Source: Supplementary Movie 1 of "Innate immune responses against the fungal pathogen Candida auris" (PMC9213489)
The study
The authors compare how host cells and mice respond to two yeast-like fungal pathogens, Candida auris (clinical isolate BJCA001) and Candida albicans (reference strain SC5314), using cultured human epithelial and endothelial cell lines, phagocytes and infected mice.

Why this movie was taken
It is one of a set in which live fungal cells are filmed together with human cell lines. Here live C. auris (strain not named for this movie; BJCA001 is the main one used) is co-incubated with Caco-2, a human colorectal adenocarcinoma line; a companion movie shows C. albicans with the same line. Single panel, greyscale transmitted light; no fluorescent marker is described. It covers 5 h in 300 frames, played at 20 frames per second (1 s of video = 20 min), so about 1 min per frame. No clock, scale bar or labels are visible in the two frames checked; the magnification of this movie is not stated.

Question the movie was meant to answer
What happens between the C. auris cells and the Caco-2 cells during co-incubation, and are the fungal cells taken up or not?

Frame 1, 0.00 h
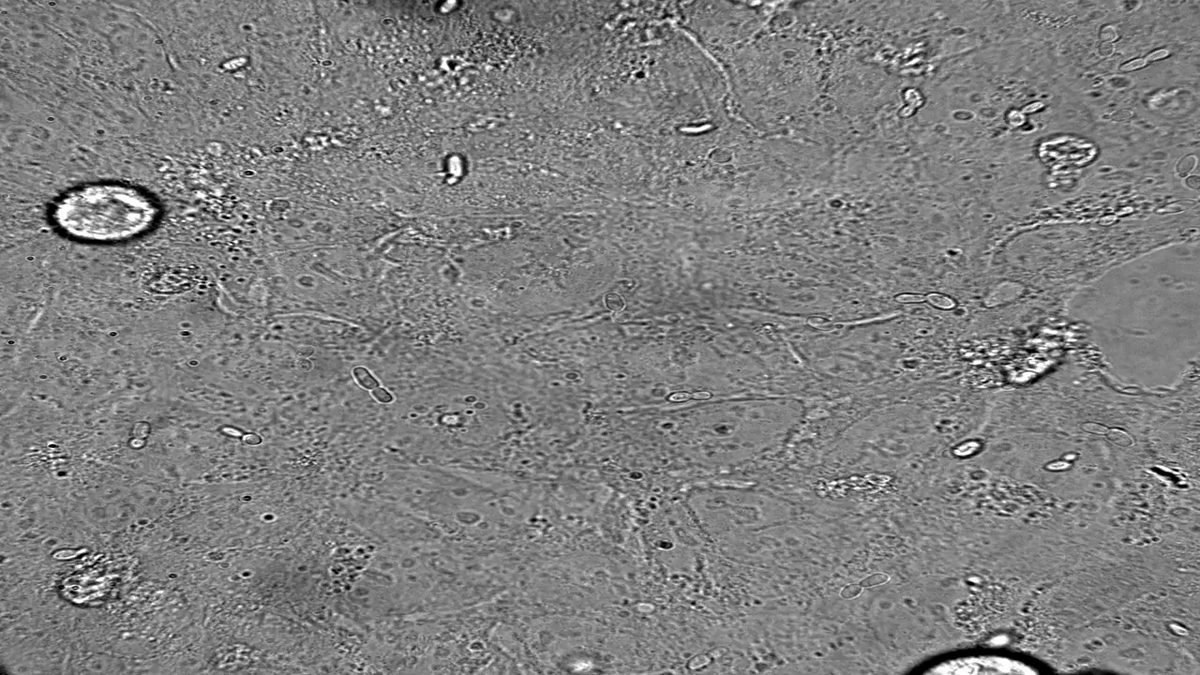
Two partners share this dish: a sheet of Caco-2 gut epithelial cells, and C. auris yeasts settled among them. The Caco-2 cells are spread thin and nearly confluent, with faint nuclei, clusters of refractile granules and vesicles (probably perinuclear), and ridge-like lines that are probably cell margins or folds rather than hyphae. One smooth, cell-free gap with a sharp epithelial edge remains at the margin of the field. A few round, highly refractile bodies are probably loosely attached or dying host cells, though mitotic rounding is possible.

The yeasts stand out because their walls refract light. They are ovals, singly or as mother-bud pairs, so many were already in the budding cycle when filming began, and none carries a germ tube. In other work, C. albicans hyphae enter epithelium by pushing in or by triggering endocytosis through invasins such as Als3, but enterocytes were found not to endocytose it (PMC3351431). C. auris usually stays as yeast, so neither route is an obvious way into these cells.

The movie therefore asks whether these yeasts adhere, are engulfed, or simply multiply beside the host. For now they are scattered and mostly separate. Their differing sharpness suggests different heights, but one transmitted-light plane cannot tell yeasts on top of a cell from yeasts inside it.

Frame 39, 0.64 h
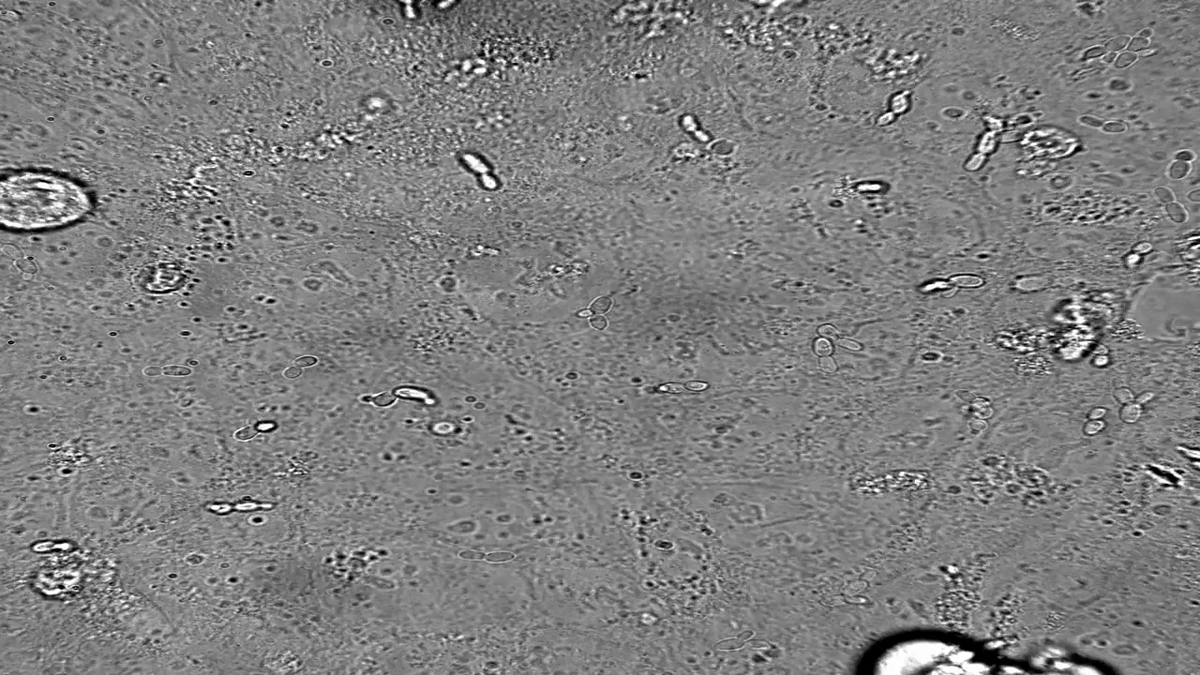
The C. auris cells are multiplying as yeast beside the Caco-2 cells, with no clear uptake. Several pairs have become groups of three or four, notably near the gap, as cells bud again before separating. One large pair shows this directly: it starts to bend at about 0.45 h and is sharply folded by about 0.55 h, when a small bud emerges at a free pole. That bud enlarges through 0.64 h, and a knob at the partner's free end is probably another. The fold probably means that the mother-bud junction has become flexible, though the cells also tip, and they stay joined. Some extra yeasts elsewhere may have settled into focus rather than been born here. None shows a germ tube.

Many yeasts swivel and tilt, their ends brightening by turns, so they seem loosely held, although rotation alone cannot exclude a roomy vacuole. No distinct vacuole or engulfing membrane is visible.

The epithelium meanwhile spreads into its gap: the edge and its granular cell advance while fixed debris stays put, so this is not stage drift. The ridges fade early, fitting flattening margins or a focus change, and further arguing against hyphae. The rounded host body at the opposite side shifts steadily, consistent with loose attachment.

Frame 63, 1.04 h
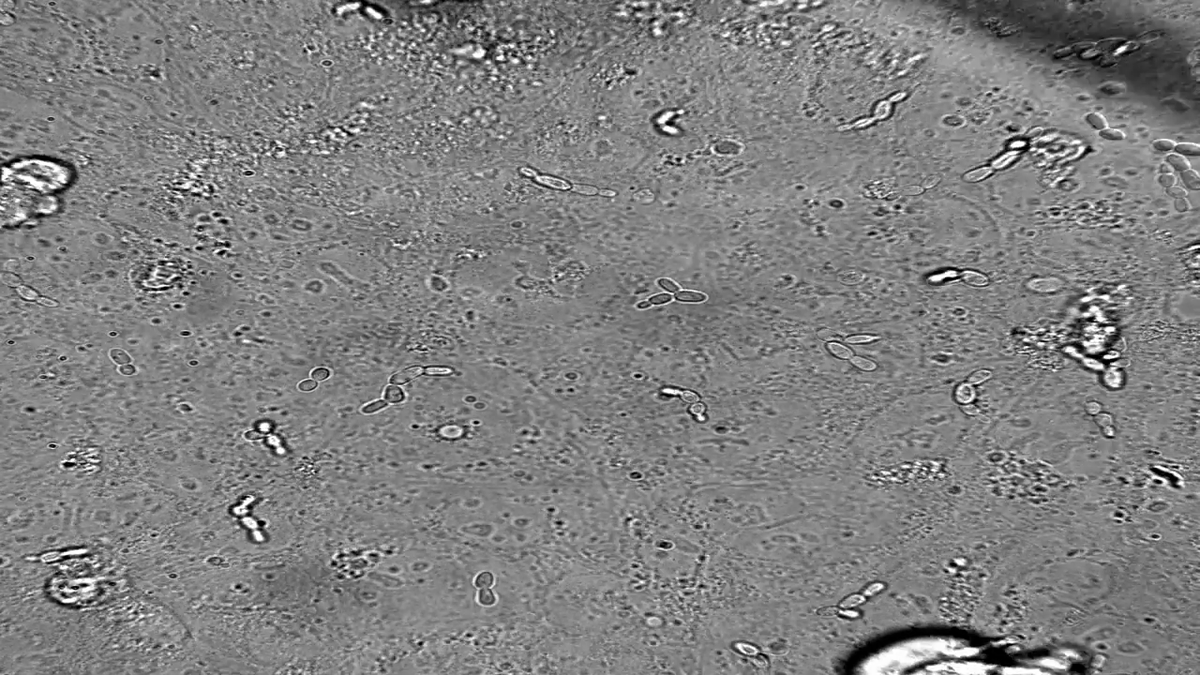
The C. auris cells keep budding without fully separating, and none is clearly taken up. A tilted pair in the upper middle of the sheet turns to lie flat, and its end buds then enlarge between about 0.82 and 1.04 h, giving a short chain of four cells. The bud on the large folded pair reaches full oval shape by about 0.84 h, roughly 20 minutes after it emerged. Constrictions between the ovals mark these as budding chains, not hyphae.

Attachment looks uneven. Many chains still swing between frames. The chain beside a rounded granular host cell swings from steep to shallow at about 0.79-0.82 h while its inner end stays at the host, then holds, suggesting one-ended adhesion or snagging. A three-cell chain near the gap leaves its spot in about a minute and lodges against the large granular host cell at about 1.00 h, far too fast for growth.

The epithelial gap shrinks steadily to a small remnant at the field margin by 1.04 h, so the sheet is still spreading. Meanwhile the rounded host body at the opposite margin becomes irregular and lobed from about 0.82 h. It is partly out of view, and this could be blebbing of a dying cell or the blebbing and furrowing of a dividing one. Nothing shows that yeasts caused it.

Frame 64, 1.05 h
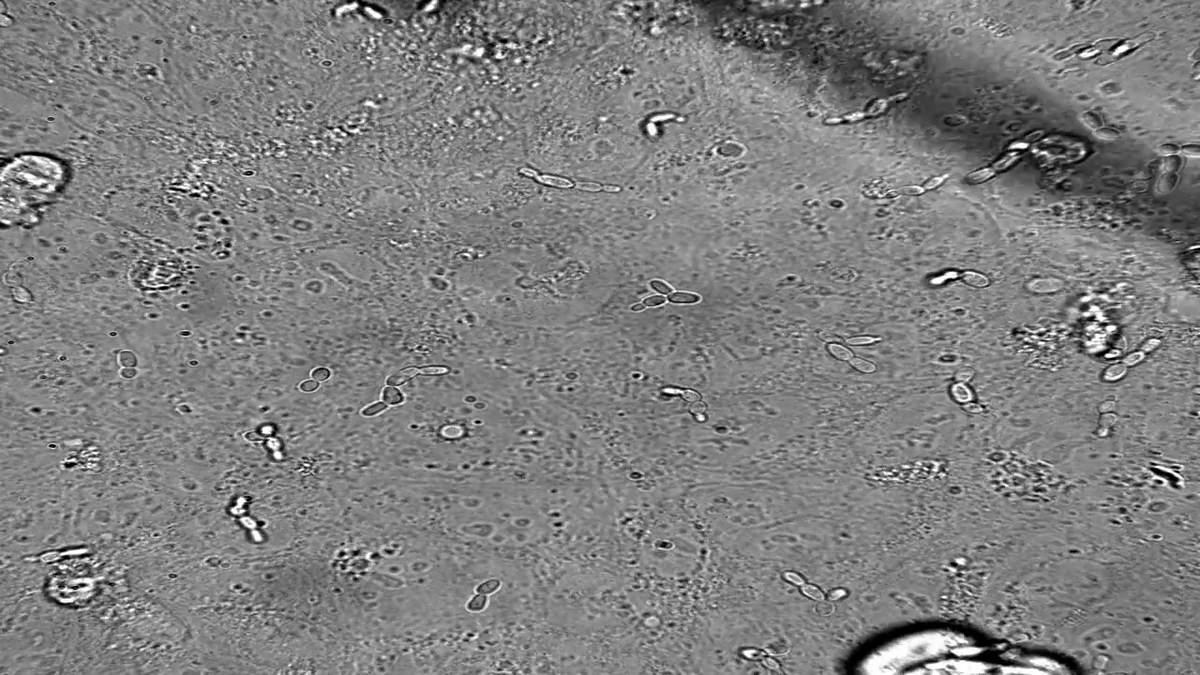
The C. auris chains stay loosely held on the Caco-2 sheet, and in about a minute several reorient without any clear uptake. The clearest case is the group against the large granular host cell near the shrinking gap. It swings outward into a flat chain of at least three ovals, while its large end cell stays almost in place. That is far too fast for growth, and pivoting about one end suggests a single weak contact, probably with the others free in the medium. A vacuole tight around the whole group would probably not allow such a swing.

A faint chain beside another granular patch sharpens, and the cluster at the field margin shows fewer cells, both probably from tilting through focus. By contrast, the chain beside the rounded granular cell keeps its place for now, as expected of a local hold by adhesion or snagging.

The dark band crossing the epithelium is probably an out-of-focus shadow, not bare substrate, because yeasts and host granules persist beneath it. The real gap is now only a small remnant at the margin.

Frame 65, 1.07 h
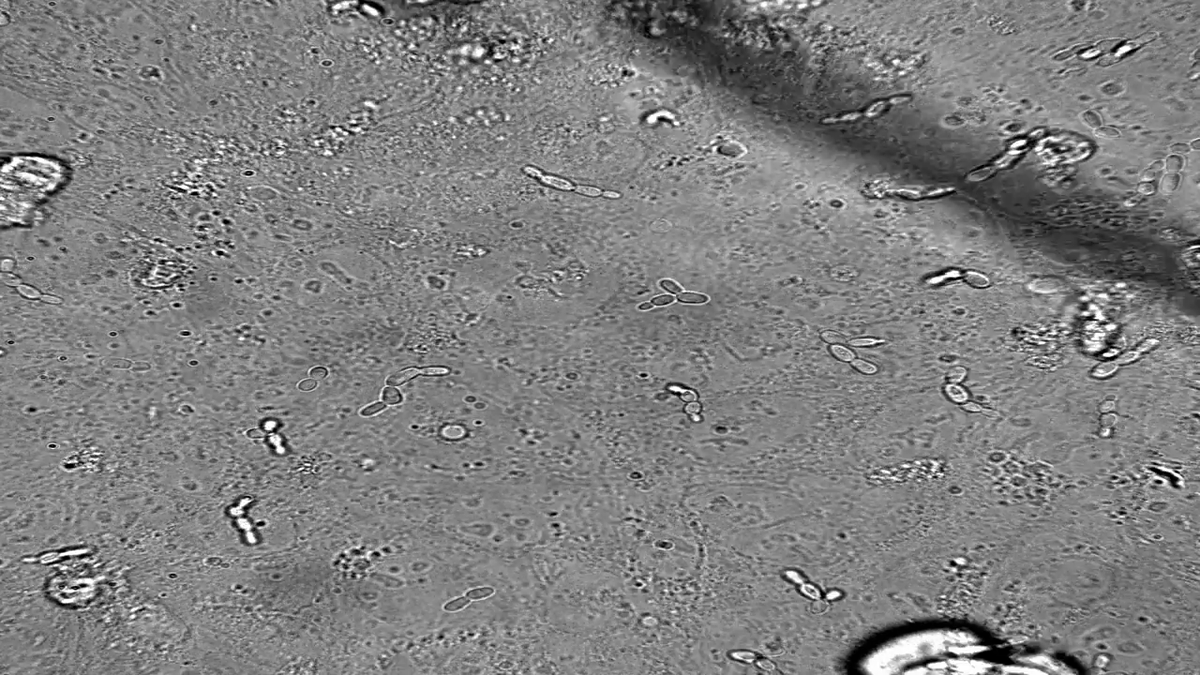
The C. auris chains are still rocking on the Caco-2 sheet, and the extra cells that appear within this minute are existing buds turning into view, since a new bud takes far longer to grow. At the field margin by the shadow, the cluster that seemed to lose cells at 1.05 h shows a second chain beside its large pair again, which supports tilting rather than detachment. Likewise, the nearby three-cell group reveals a fourth oval, and a large mother cell shows a longer tapering row of daughters. A mother-bud pair on the opposite side of the sheet swings about a quarter turn and fades, so it is probably held weakly or not at all.

The chain that swung out from the granular host cell now stays put, as does the one against the rounded granular cell. Contact with host material may steady them, but neither shows an enclosing membrane. The dark band shifts while the cells beneath it persist, so it is a shadow, probably from something floating above.

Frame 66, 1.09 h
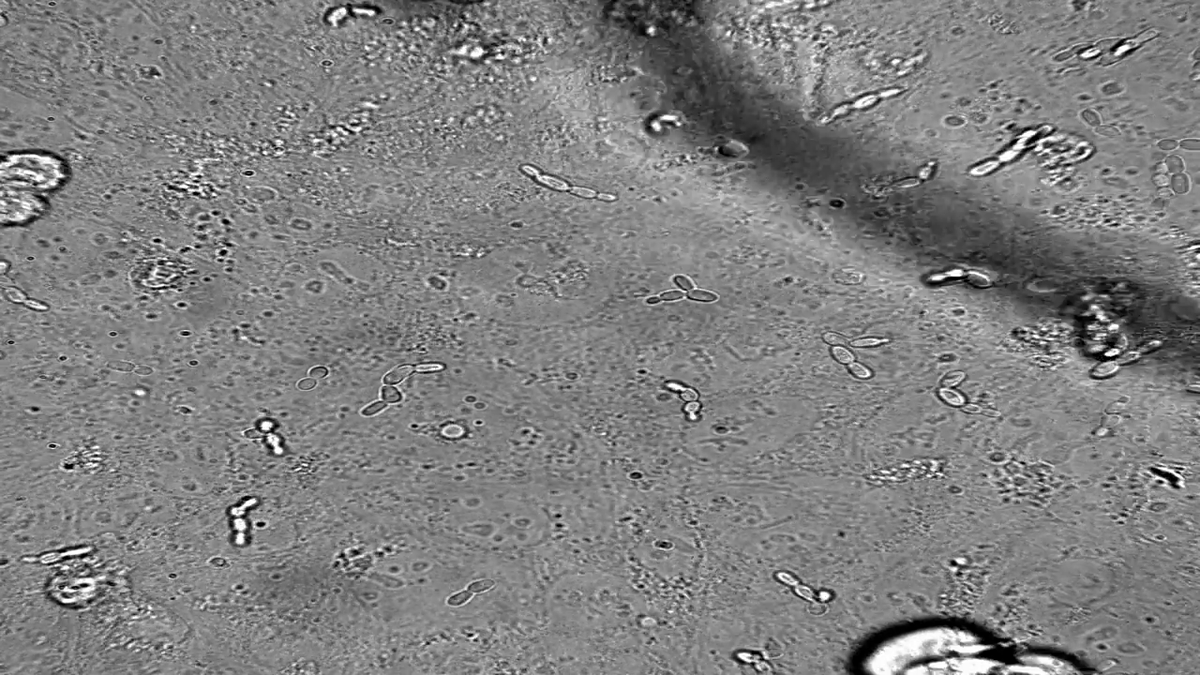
The C. auris chains remain tethered but mobile on the Caco-2 sheet, with no visible uptake. The clearest change is in the chain touching the small granular patch beneath the shadow. It lay nearly flat at 1.07 h, but now its outer cell angles sharply away while the inner end stays at the patch. This probably combines pivoting about a contact with tilting or flexing at a mother-bud junction, and it argues against a vacuole wrapped tightly around the whole chain.

The central branched group also swivels about its shared junction, and a short chain toward the field margin tilts and fades. The chains against the larger granular host cells and the rounded granular cell hold their places, still without an enclosing membrane.

The lobed host body at the opposite margin now shows a clear cleft between two rounded parts. That keeps cell division open alongside blebbing, unless the body simply turned. The granular cell that darkens is only under the drifting shadow.

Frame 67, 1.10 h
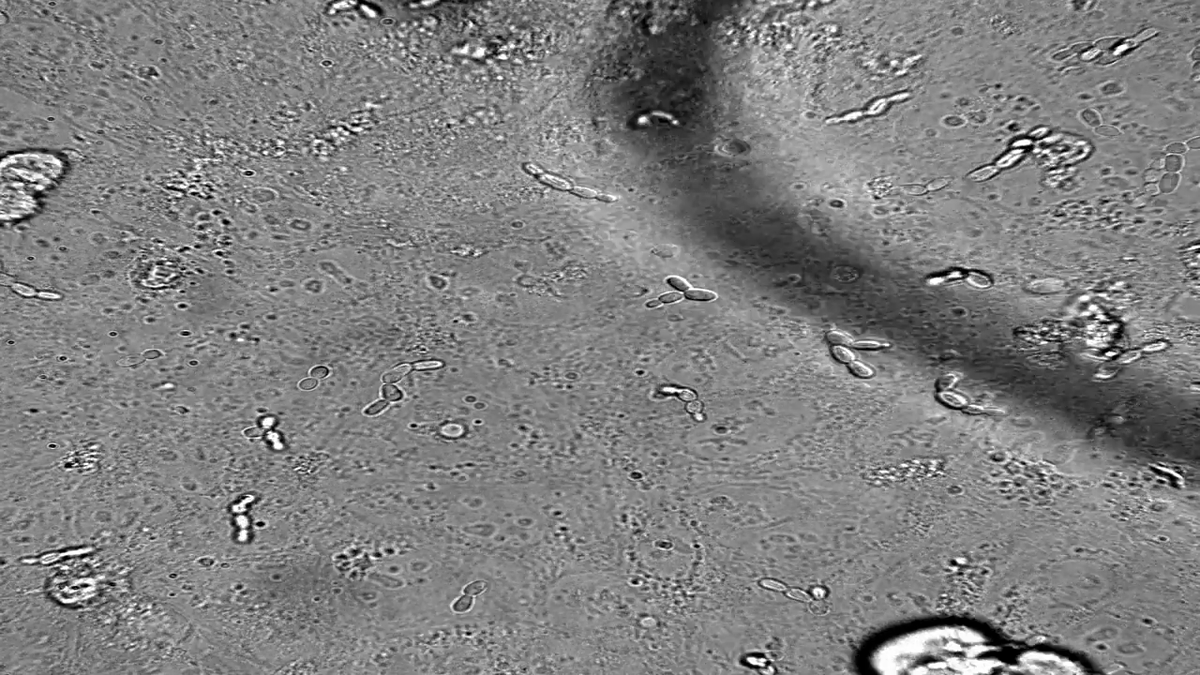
The C. auris chains are still flexing and rocking on the Caco-2 sheet, with no visible uptake. The chain at the small granular patch has unfolded within about a minute: the outer cell that angled sharply away at 1.09 h now lies nearly in line, while the inner end stays beside the patch. Such quick reversal rules out growth and fits passive tilting, probably driven by fluid motion, with the mother-bud junction still intact.

The cluster near the field margin also rearranges into a more upright row, and two small groups low in the sheet swivel, so weak holding is widespread. The chain against the rounded granular cell keeps its contact, and its constrictions are now clearer, showing about four joined yeast cells rather than a hypha. Contact alone still cannot separate adhesion from trapping.

The granular host cell near the shrinking gap brightens as the shadow moves off, confirming that its darkening was not injury. The cleft host body is unchanged, leaving division or blebbing unresolved.

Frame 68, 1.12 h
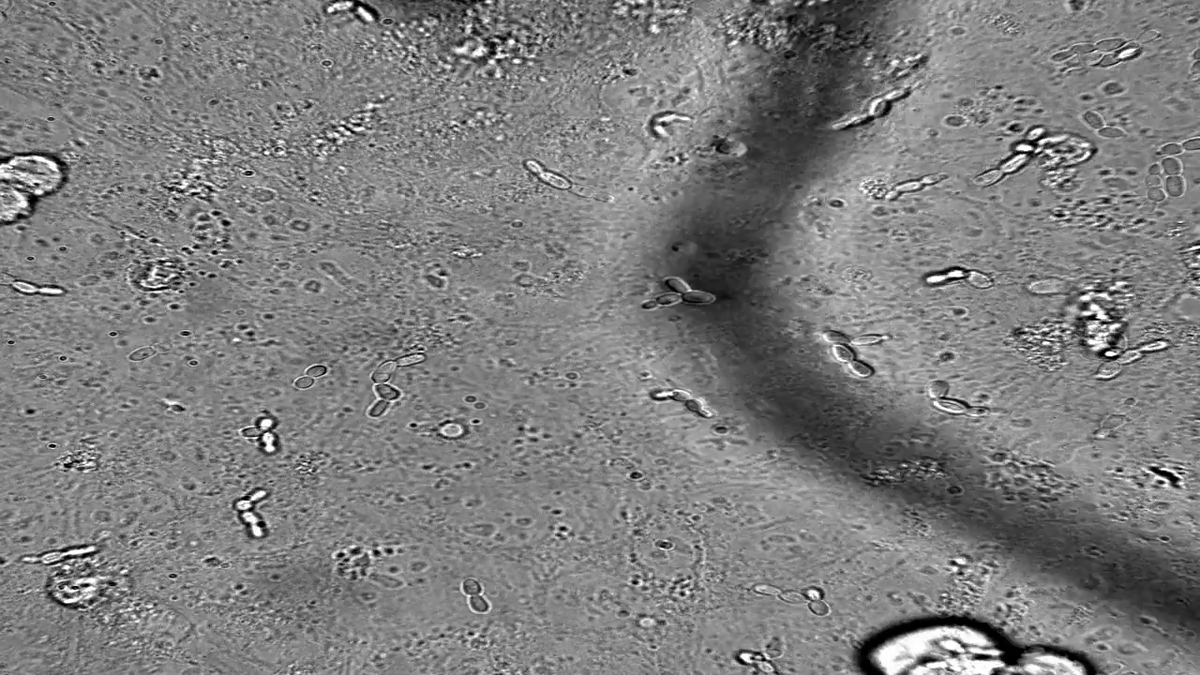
The C. auris chains keep flexing on the Caco-2 sheet, and none is visibly taken up. The chain at the small granular patch comes into sharper focus, showing about three joined ovals with its inner end still against the granules. It has now kept that contact through its swing and recovery, which favours a local tether, though adhesion and trapping remain indistinguishable.

Elsewhere, a hooked chain below the central branched group opens toward a line, while an upright chain on the opposite side kinks at a junction. Opposite changes within a minute point to passive bending or rolling, probably driven by fluid motion, not growth. The four-cell chain in the upper middle now shows two sharp cells and a faint tail, probably because its far end tilted out of focus. Similarly, a second oval appearing beside a single yeast is too sudden to be a new bud.

The central group and the chain against the rounded granular cell largely hold their places. The cleft host body keeps two rounded lobes, leaving division or blebbing unresolved.

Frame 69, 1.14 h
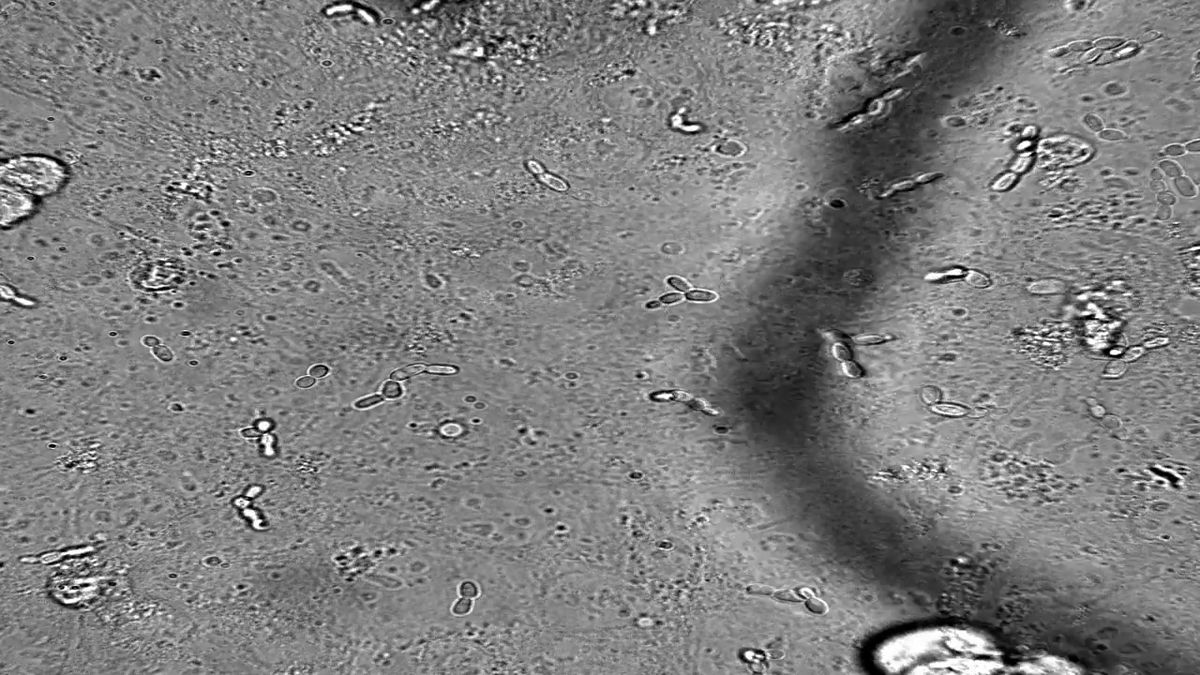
The C. auris chains are still pivoting as loosely held multicellular groups on the Caco-2 sheet, with no visible uptake. The clearest case is an upright chain of about four cells in the middle of the sheet. Within about a minute, its lower arm swings sideways and its upper arm turns in the same sense, while the rounder cell between them barely moves. Turning about a mid-chain cell suggests that this cell bears the main contact and both ends are free, although rolling could look similar.

The chain at the rounded granular host cell pivots too: its outer arm turns to a steeper angle while its inner end stays at the host, so one end is held and the rest is free. Elsewhere a faint single oval becomes a mother-bud pair and the upper-middle chain loses its remaining faint tail. All are too quick for growth or separation.

The chain at the small granular patch keeps its position and angle as the shadow passes over it, extending the evidence for a local tether there. The branched group, now clear of the shadow, is unchanged, and the cleft host body still shows two lobes.

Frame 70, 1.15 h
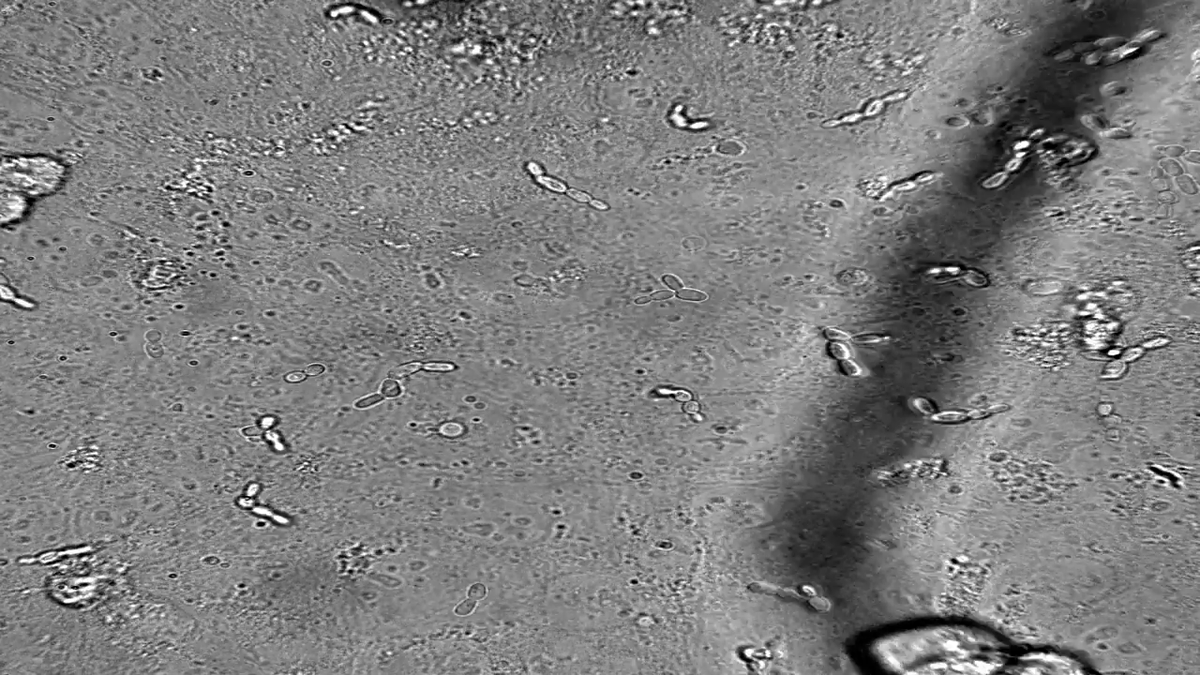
The C. auris chains keep tipping in and out of the focal plane on the Caco-2 sheet, with no visible uptake. The upper-middle chain settles an earlier question: its missing far end returns as two small ovals in line with the two larger ones, so its daughters had tilted away, not detached. Likewise, the large mother cell below the shadow now shows its tapering daughters sharply. Neither chain could have grown these cells in a minute.

Elsewhere, a short chain near the middle of the sheet folds at a junction, a hooked chain swings its lower arm outward, and two mother-bud pairs fade, fitting loosely held cells moved by fluid.

The chains at the small granular patch and the rounded granular cell keep their contacts as the shadow shifts, still without an enclosing membrane. Persistent contact favours tethering but does not show adhesin binding. The cleft host body remains two-lobed.

